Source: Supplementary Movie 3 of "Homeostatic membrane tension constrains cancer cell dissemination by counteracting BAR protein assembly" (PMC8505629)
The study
The authors ask how plasma membrane tension, and the attachment of the membrane to the underlying actin cortex, relate to the shape and motility of epithelial and cancer cells. They use optical tweezers, gene knockdown, and 2D and 3D culture.

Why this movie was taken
It is part of the tests of membrane-to-cortex attachment regulators in MCF10A cells, a human non-tumorigenic mammary epithelial line. Cells were transfected with siRNA, embedded as single cells in a type-I collagen matrix, and filmed by phase contrast (20x objective, 37 °C); there is no fluorescent marker. Four labelled panels: si-Control (top left, non-targeting siRNA), si-RHOA (top right), si-ERM (bottom left; ezrin, radixin and moesin, which link membrane to cortex, knocked down together), si-SLK+STK10 (bottom right; two kinases that act on ERM proteins). RHOA is described as acting upstream of these kinases. One frame per 10 min; the printed clock (read as h:min) runs from 00:00 to 18:50. Scale bar 20 µm.

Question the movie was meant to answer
What shape and motility do single cells show in a 3D matrix under each knockdown, compared with control?

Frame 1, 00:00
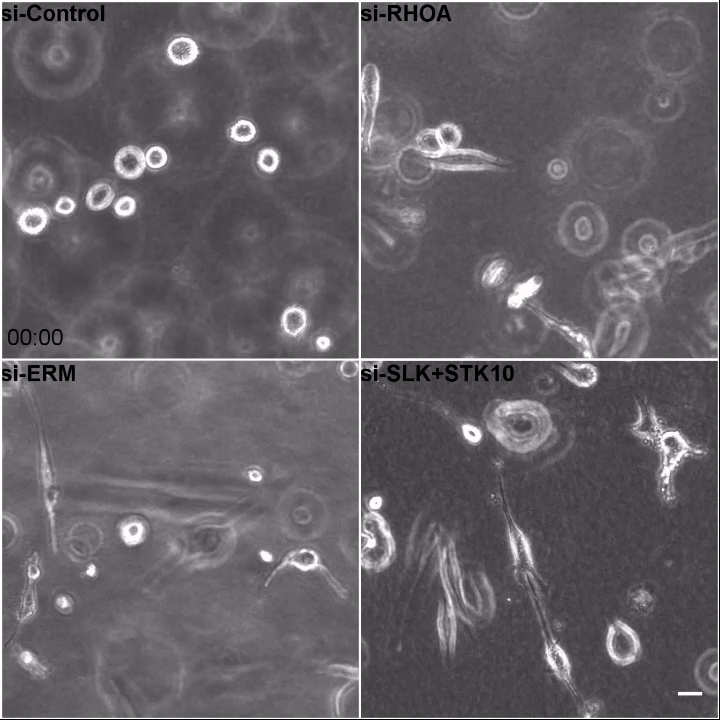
These MCF10A mammary epithelial cells sit singly in a collagen I mesh, where each cell's shape reflects a contest between protrusive actin pushing the membrane outward and a cortex holding it in. From other work, ezrin, radixin and moesin, opened by phosphorylation from SLK and STK10, tether membrane lipids to cortical actin. Strong tethering raises the force needed to lift or deform the membrane. RHOA is placed upstream of the kinases, but it also drives ROCK-myosin contractility, so its loss alone cannot isolate tethering; the ERM and kinase knockdowns test that link more directly.

The panels already differ as filming starts, so the knockdowns probably acted while cells settled into the gel. In-focus control cells are round and compact, without long processes. Without RHOA, several cells are elongated, one trailing a long, thin, beaded extension. ERM-depleted cells include a slender spindle and a cell bending two arms into the matrix, while SLK+STK10-depleted cells form long bipolar spindles and a branched, multi-armed shape. Some cells in every knockdown remain round, perhaps from uneven knockdown, recent division or poor health. The faint ringed bodies are cells at other depths, so their shapes cannot be judged. Whether elongation brings migration is not yet known.

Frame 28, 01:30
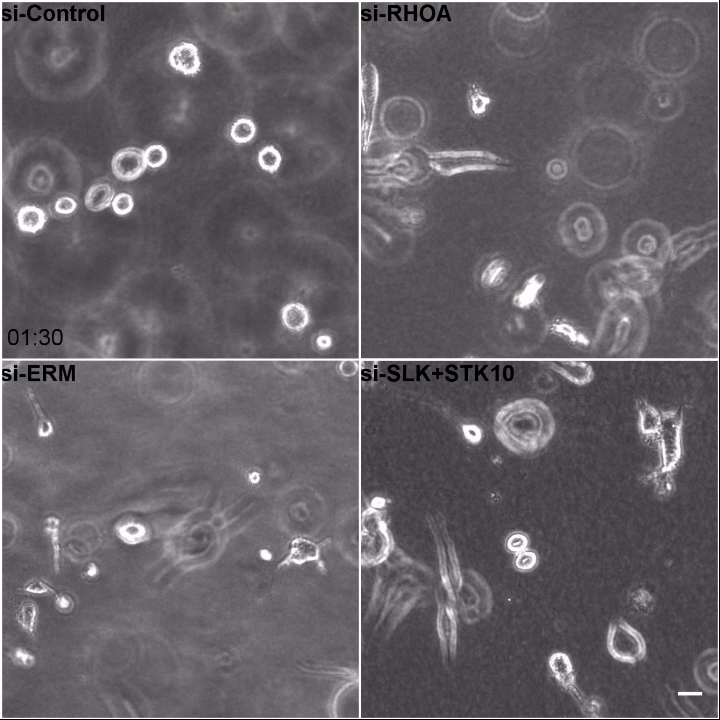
Knockdown cells now turn protrusion into movement, while control cells stay round and almost in place; one control cell only roughens at its surface. Without RHOA, two touching round cells, possibly sisters of a recent division, stretch in opposite directions within about 40 min, then part. One pulls in its rear by 00:50 and withdraws its front by 01:20, ending compact about 35 µm from its start, so contractile retraction survives. The beaded "extension" I described is probably a separate cell or fragment: it has pulled free of its neighbour and shortened.

The slender ERM-depleted spindle resolves abruptly into two bodies moving apart, probably two cells in tandem, and the two-armed cell draws in its arms. These shapes are transient stages of extension and retraction.

One SLK+STK10-depleted spindle withdraws its processes, becomes oval and then appears as a tight pair of round cells, most likely a division. In other systems the Slik kinase and ERMs stiffen the mitotic cortex (PMC7423972); here rounding still occurred, perhaps through residual protein or other cortical machinery.

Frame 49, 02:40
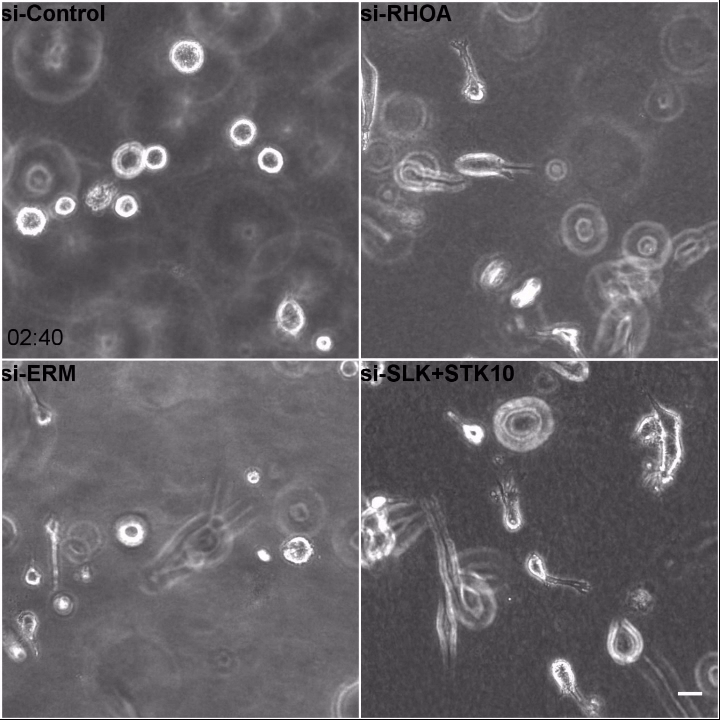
The SLK+STK10-depleted pair now behaves as daughters leaving mitosis, which strengthens the division reading. Within 20 min the rounded cells lengthen along their shared axis, then send branching protrusions into the collagen from opposite ends. They remain joined until at least 02:20; by 02:30 they have parted, each with a rounded rear behind a forked or slender front. Pulling by the two fronts probably helped break the last connection, and the compact rears show that contractility survives. Weak membrane tethering could make such rapid spreading easier, though adhesion and actin assembly may also contribute.

Without RHOA, a compact cell grows a forked process, while a spindle draws in its rear and advances away from its neighbour. The formerly two-armed ERM-depleted cell becomes round, perhaps entering mitosis or simply retracting.

Control cells stay mostly round. One becomes a teardrop, so some shape change remains possible. Another loses its bright phase-contrast rim between 02:20 and 02:30 and turns granular all at once; so abrupt a loss suggests its membrane ruptured and the cell died.

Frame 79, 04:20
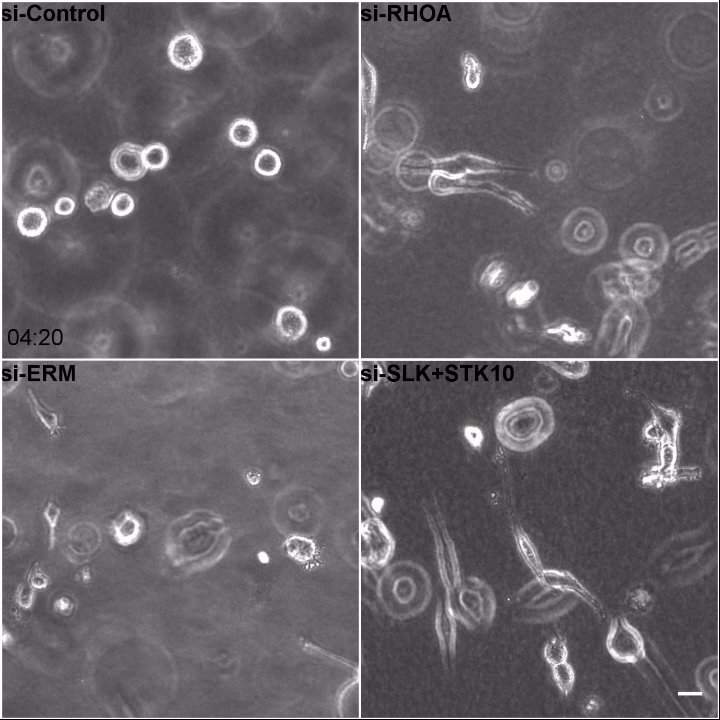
SLK+STK10-depleted daughters now switch polarity instead of simply crawling apart. The upper daughter keeps a long, thin process behind it while its formerly rounded end narrows and extends toward its sister, reaching her in projection by 04:00. The lower daughter's front extends to a neighbouring teardrop cell by about 03:10, and her body follows. New actin-rich fronts can probably form readily where the membrane is weakly tethered, although collagen tracks or cell contact could also guide them. A second cell in this panel rounds, becomes a pair by 04:00 and starts to elongate by 04:20, most likely another division followed by quick respreading.

Without RHOA, two cells lengthen alongside each other, while another loses its long process between 04:00 and 04:20, so rapid retraction remains possible. Without ERM, a thin process enters from the panel edge by 03:30 and its tip advances almost 40 µm by 04:20, while a rounded cell grows small surface projections.

Living control cells barely move, and the teardrop rounds again. The granular cell stays granular and grows fainter without regaining a bright rim, as expected of a dead remnant.

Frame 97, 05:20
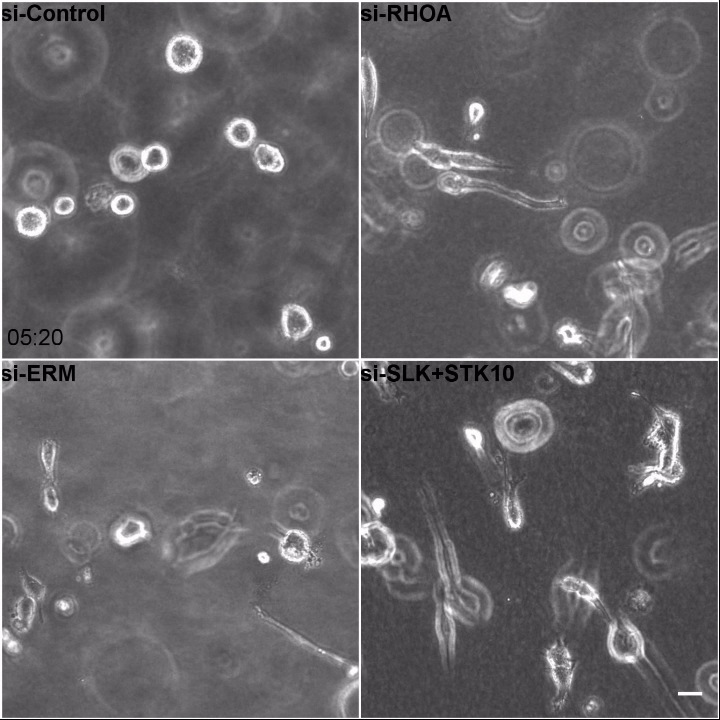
SLK+STK10-depleted cells keep changing polarity. The upper daughter holds its contact with her sister until about 04:50, then pulls that end back within 10 min and shifts her body toward her old trailing process. Rapid release and cortical contraction probably drive this reversal, so these cells can extend a front easily but do not always keep it. The second pair presses together and grows spikes around its whole outline, but from 05:00 a sharp boundary crosses its middle. That supports division, with the two daughters respreading while still attached rather than crawling apart as the first pair did.

Without ERM, a thin process lengthens by roughly 45 µm in the hour, while a spindle shortens, re-extends and meets its neighbour. Without RHOA, one of the paired cells extends its front and draws its rear forward, as the other shifts the opposite way; a small cell travels about 30 µm.

One control cell becomes oval by 04:40, turns lobed by 04:50, then stays as a compact, uneven body. This may be a division whose daughters do not spread, although large blebs could look similar.

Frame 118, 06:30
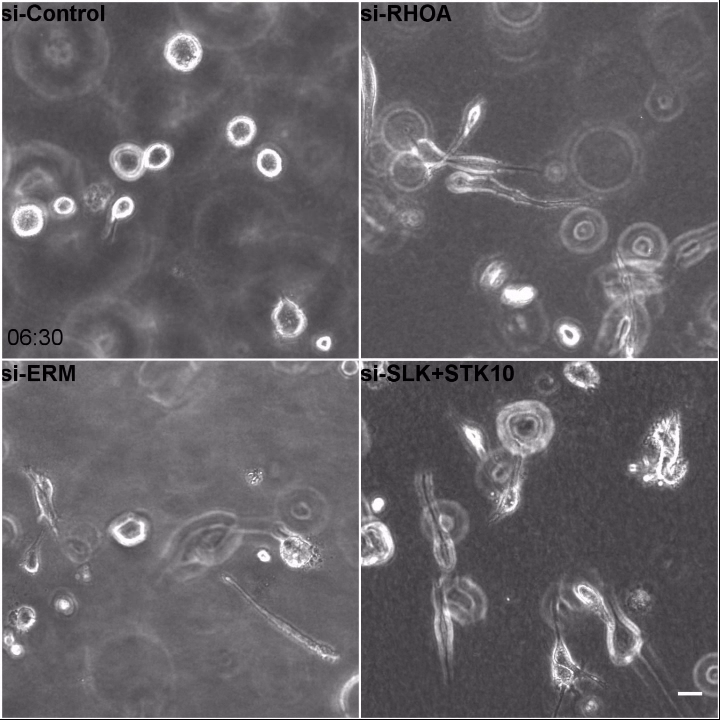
Knockdown cells keep linking protrusion to displacement. The thin ERM-depleted "process" is better read as a whole slender cell: its front advances another 40 µm or so through the collagen while its rear end draws clear of the panel edge, so the cell moves as well as lengthening. A process also bridges a round ERM-depleted cell and an out-of-focus neighbour by 05:50; which cell owns it is unclear, and they may lie at different depths.

Without RHOA, the small teardrop cell becomes a bipolar spindle and reaches the paired cells in projection by about 06:00, while a spiky cell below rounds up. SLK+STK10-depleted cells remain multipolar: the second pair of daughters stays joined across a clear boundary while sending out end and side processes, and another cell's smooth, rounded end becomes spiky between 06:20 and 06:30, perhaps a new front. Weak tethering could lower the barrier to such switches.

The lobed control cell is again single, round and smooth, so transient blebbing, or a cleavage that regressed, fits better than a completed division. A control neighbour grows a short, thin process by 06:00 but hardly moves, so protrusion alone does not guarantee migration.

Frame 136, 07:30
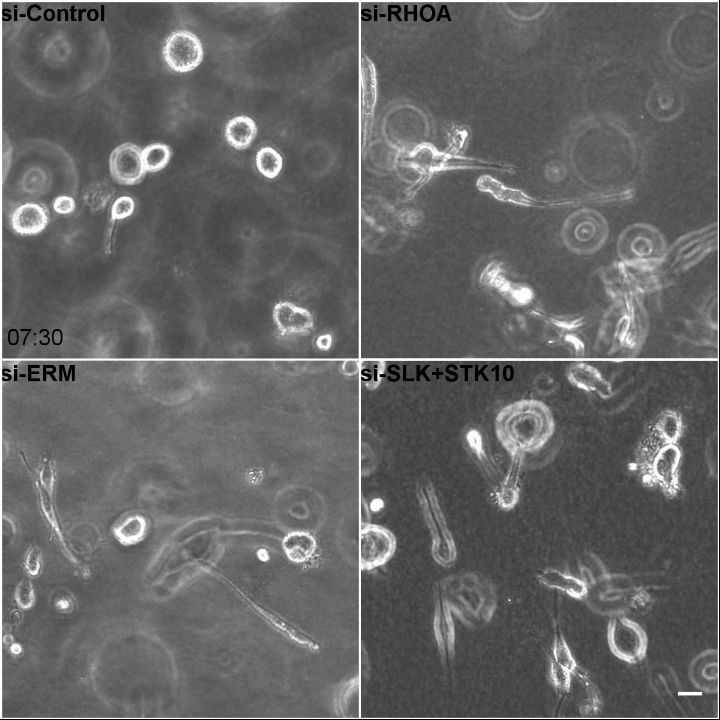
RHOA-depleted cells can apparently still divide. The cell that rounded up earlier lengthens from 06:40 and resolves into two compact bodies by about 07:00; by 07:30 both spread, one sending a process well away from the other. RHOA normally drives the cytokinetic ring, so residual protein after knockdown may suffice, though final separation is not resolved. Quick respreading again follows rounding. Nearby, one of the paired cells moves its front and rear forward together, about 20 µm or more.

Without ERM, the slender cell keeps its length while both ends advance 20–30 µm, so extension and retraction are well coupled.

SLK+STK10-depleted cells keep changing fronts: one extends a thin tip until about 07:10 and withdraws it by 07:30. Two bodies joined in an arch part by about 07:00; one points a new front away while the other rounds. The second pair of daughters remains attached as the boundary between them turns oblique. The branched cell at the far side, present from the start, resolves into two smooth-edged bodies by 07:00, so it may be a small group rather than one cell.

A control cell lengthens its thin process with its body fixed; another becomes bilobed in place.

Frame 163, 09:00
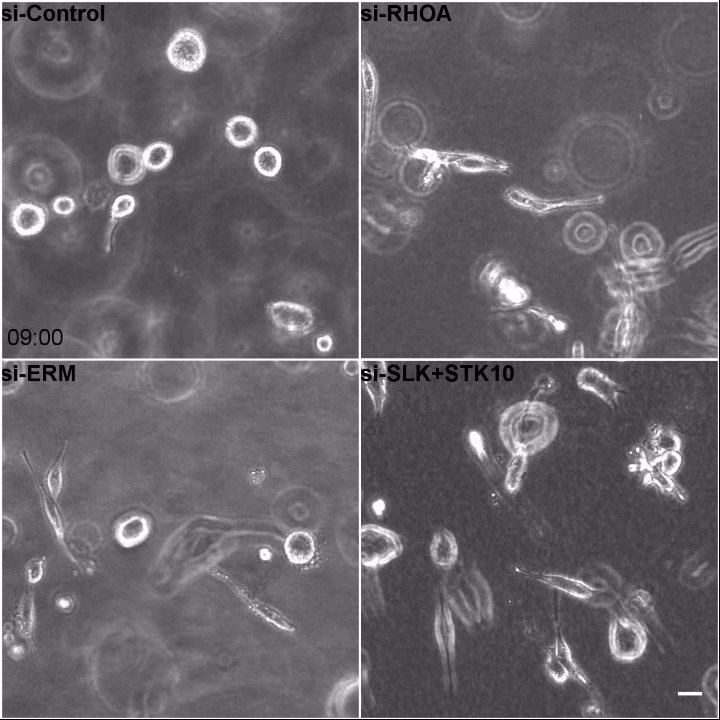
Retraction now dominates in several knockdown cells, showing that weakened tethering does not abolish contractile pulling. A RHOA-depleted cell draws its rear forward by almost 30 µm while its front stays put, then pulls that front back by more than 20 µm between 08:40 and 09:00. The front's anchorage to collagen probably gave way under tension that residual RHOA or other myosin regulators could supply. Beside it, a paired cell's body fills its own slender process by 08:30, while the tip barely advances.

The slender ERM-depleted cell likewise pulls in its rear, but its leading end stalls near the out-of-focus neighbour, so it shortens and thickens: extension and retraction are less coupled than I suggested.

One SLK+STK10-depleted cell withdraws its long process and becomes oval. Another extends by 08:00, shortens slightly and re-extends by 09:00. The second pair of daughters slides from end-to-end to side-by-side, still touching. The branched group sends out a new arm and several knob-like projections, possibly blebs.

Control cells remain in place; the bilobed one becomes a smooth oval by 08:30, favouring transient shape change over division.

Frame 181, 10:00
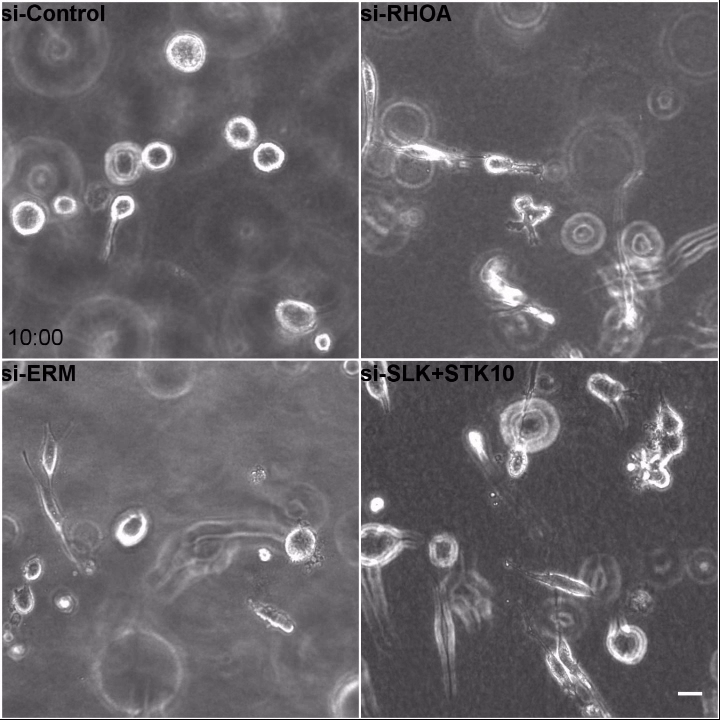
RHOA-depleted cells can build a new front before giving up the old one. The cell whose front slipped back earlier pushes out a side bulge by about 09:30 while its long process remains; that process then collapses, and by 10:00 a forked protrusion points off at a steep angle. Weak tethering probably makes a second protrusion site cheap to start, while contraction removes the first. Above it, a paired cell draws its body compact by 09:10, then advances its front roughly 30 µm, trailing a fine thread that may be a retraction fibre.

The slender ERM-depleted cell now loses its stalled lead: that end retracts about 40 µm, mostly between 09:10 and 09:40, while the rear holds, probably after front adhesions failed. A spindle elsewhere advances about 20 µm.

The branched SLK+STK10-depleted group withdraws an arm, shows two round bodies by 09:20, then re-extends by 10:00, changing shape without leaving its place. Of the second pair of daughters, the rounder one elongates beside its sister.

Control bodies stay put; one process lengthens slightly without pulling its cell along.

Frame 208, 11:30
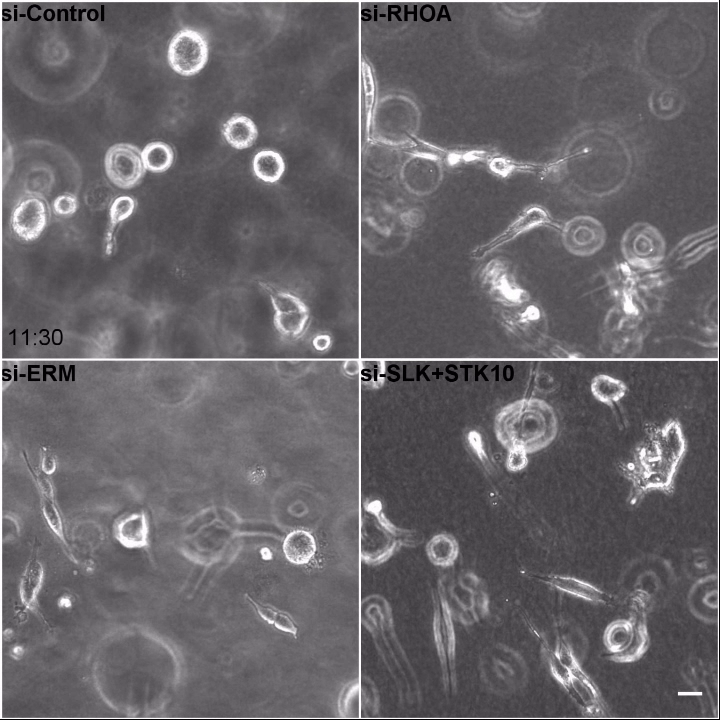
An ERM-depleted cell completes a clear division: the spindle rounds into a smooth sphere by 10:40, appears as two touching bodies by 11:00, and both daughters are lengthening again by 11:20. Strong ERM tethering is therefore not essential for rounding or cleavage here, though residual protein may help. The slender ERM-depleted cell, now short, shows a waist between two lobes by 11:10 and grows a process by 11:30. A compact cell near the panel edge becomes bipolar, and the large round cell grows a point late.

RHOA-depleted cells let competing protrusions resolve into one dominant front. The cell with the forked protrusion reduces it to a single process by 10:30, then lengthens that process to over 50 µm. A thinner one emerges from its opposite side only by 11:30. The paired cell above extends its front about 40 µm with its body almost stationary, uncoupling protrusion from translocation. Elsewhere, a long process, partly out of focus, shortens greatly after 10:30.

An SLK+STK10-depleted spindle briefly shortens and re-extends; another cell rounds as it loses one of two processes.

A control cell grows a pointed process by 10:40, and a boundary across its body is visible by 11:30. Division or two apposed cells is possible, though a fold could look similar. Control cells can therefore protrude, but their bodies still barely move.

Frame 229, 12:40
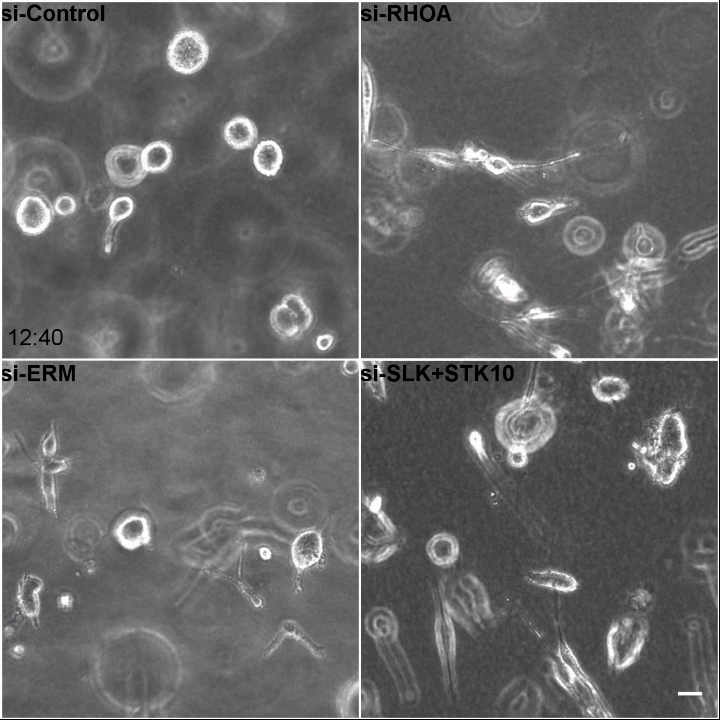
ERM-depleted cells now repeat the pattern of separation followed by quick re-protrusion. The short spindle with a waist across its middle stretches into two bodies by about 12:10, which part and each form a V-shaped, two-armed cell by 12:40. Late cytokinesis is plausible, though no spherical stage came first and two cells in tandem would look similar. The large round neighbour grows short points from opposite ends, while another spindle shortens and becomes lobed.

Without RHOA, the dominant front I described proves temporary: the long process collapses mostly between 11:40 and 12:00, leaving the body in place with a shorter process on the other side. Contraction probably overcame its collagen anchorage.

One SLK+STK10-depleted spindle holds its shape until about 12:10, then blunts one end and withdraws the other, shortening from about 60 to just over 40 µm. Another elongates from a round shape, so rounding and extension continue side by side.

The control cell with the internal boundary loses its process by 12:00 and becomes a compact lobed body, compatible with daughters that fail to spread, or with blebbing.

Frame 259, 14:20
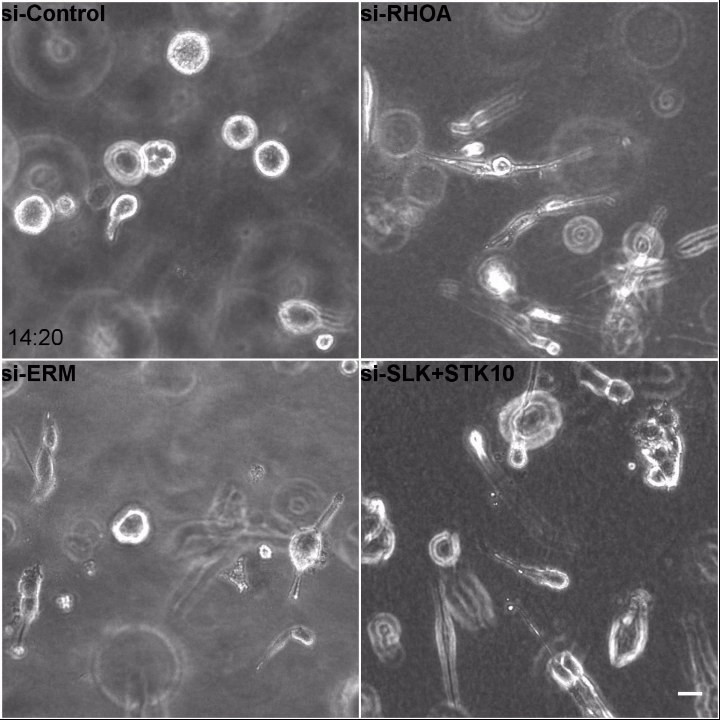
RHOA-depleted cells again go from rounding to rapid respreading. The cell that lost its dominant front becomes compact by 13:10, bilobed by 13:30, then two bodies that extend in opposite directions, spanning about 100 µm by 14:20. Division is likely, so the retraction I credited to failed anchorage may partly have been mitotic rounding. Beside the paired cells, another rounded body resolves into two by about 13:40, and an elongated, defocused cell appears above it, perhaps a daughter.

An SLK+STK10-depleted oval also divides: a boundary crosses its middle by 14:00, two round bodies follow at 14:10, and a process extends by 14:20. The shortened spindle re-extends by 13:30 and gathers its body at one end, trailing a thin tail.

The large round ERM-depleted cell lengthens opposite processes without moving its body; one V-shaped cell loses an arm.

A small control cell loses its bright rim between 13:00 and 13:10 and turns granular, most likely a second death. Another turns bilobed by 14:00 but stays compact, possibly dividing without such spreading. The lobed control cell becomes oval with fine processes, weakening the unspread-daughters reading. Weak tethering may speed post-mitotic spreading, though adhesion could contribute.

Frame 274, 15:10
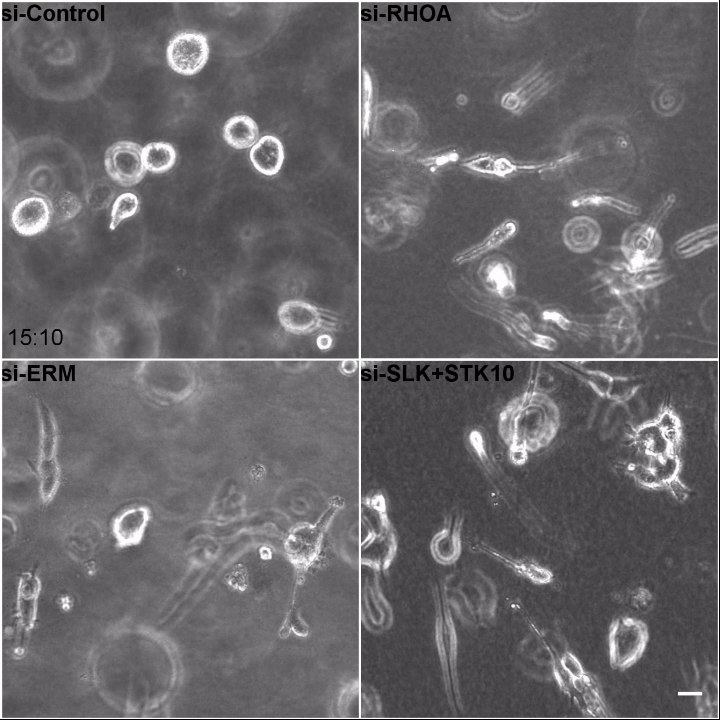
RHOA-depleted daughters complete their separation by snapping apart. The likely sisters stay linked by a narrowing bridge until about 14:50. By 15:00 they have parted, and by 15:10 a gap of roughly 50 µm separates a blunt-ended cell from a shorter one with a compact rear. So fast a recoil suggests both were pulling on the link, which then broke or was cut, and that contractility survives. The other suspected sisters also travel apart: the defocused cell moves its rounded end about 40 µm, while the compact one stretches beside the paired cells and slides the opposite way.

In the ERM panel, the large cell's lower process reaches the V-shaped neighbour in projection, giving a forked end whose ownership is unclear; the body barely shifts.

One of the newly divided SLK+STK10-depleted cells branches at the panel edge, the branched group grows many spikes, and a round cell extends a process.

A lobed control cell is smooth and round again by 14:50, favouring blebbing, or a cleavage that regressed, over completed division.

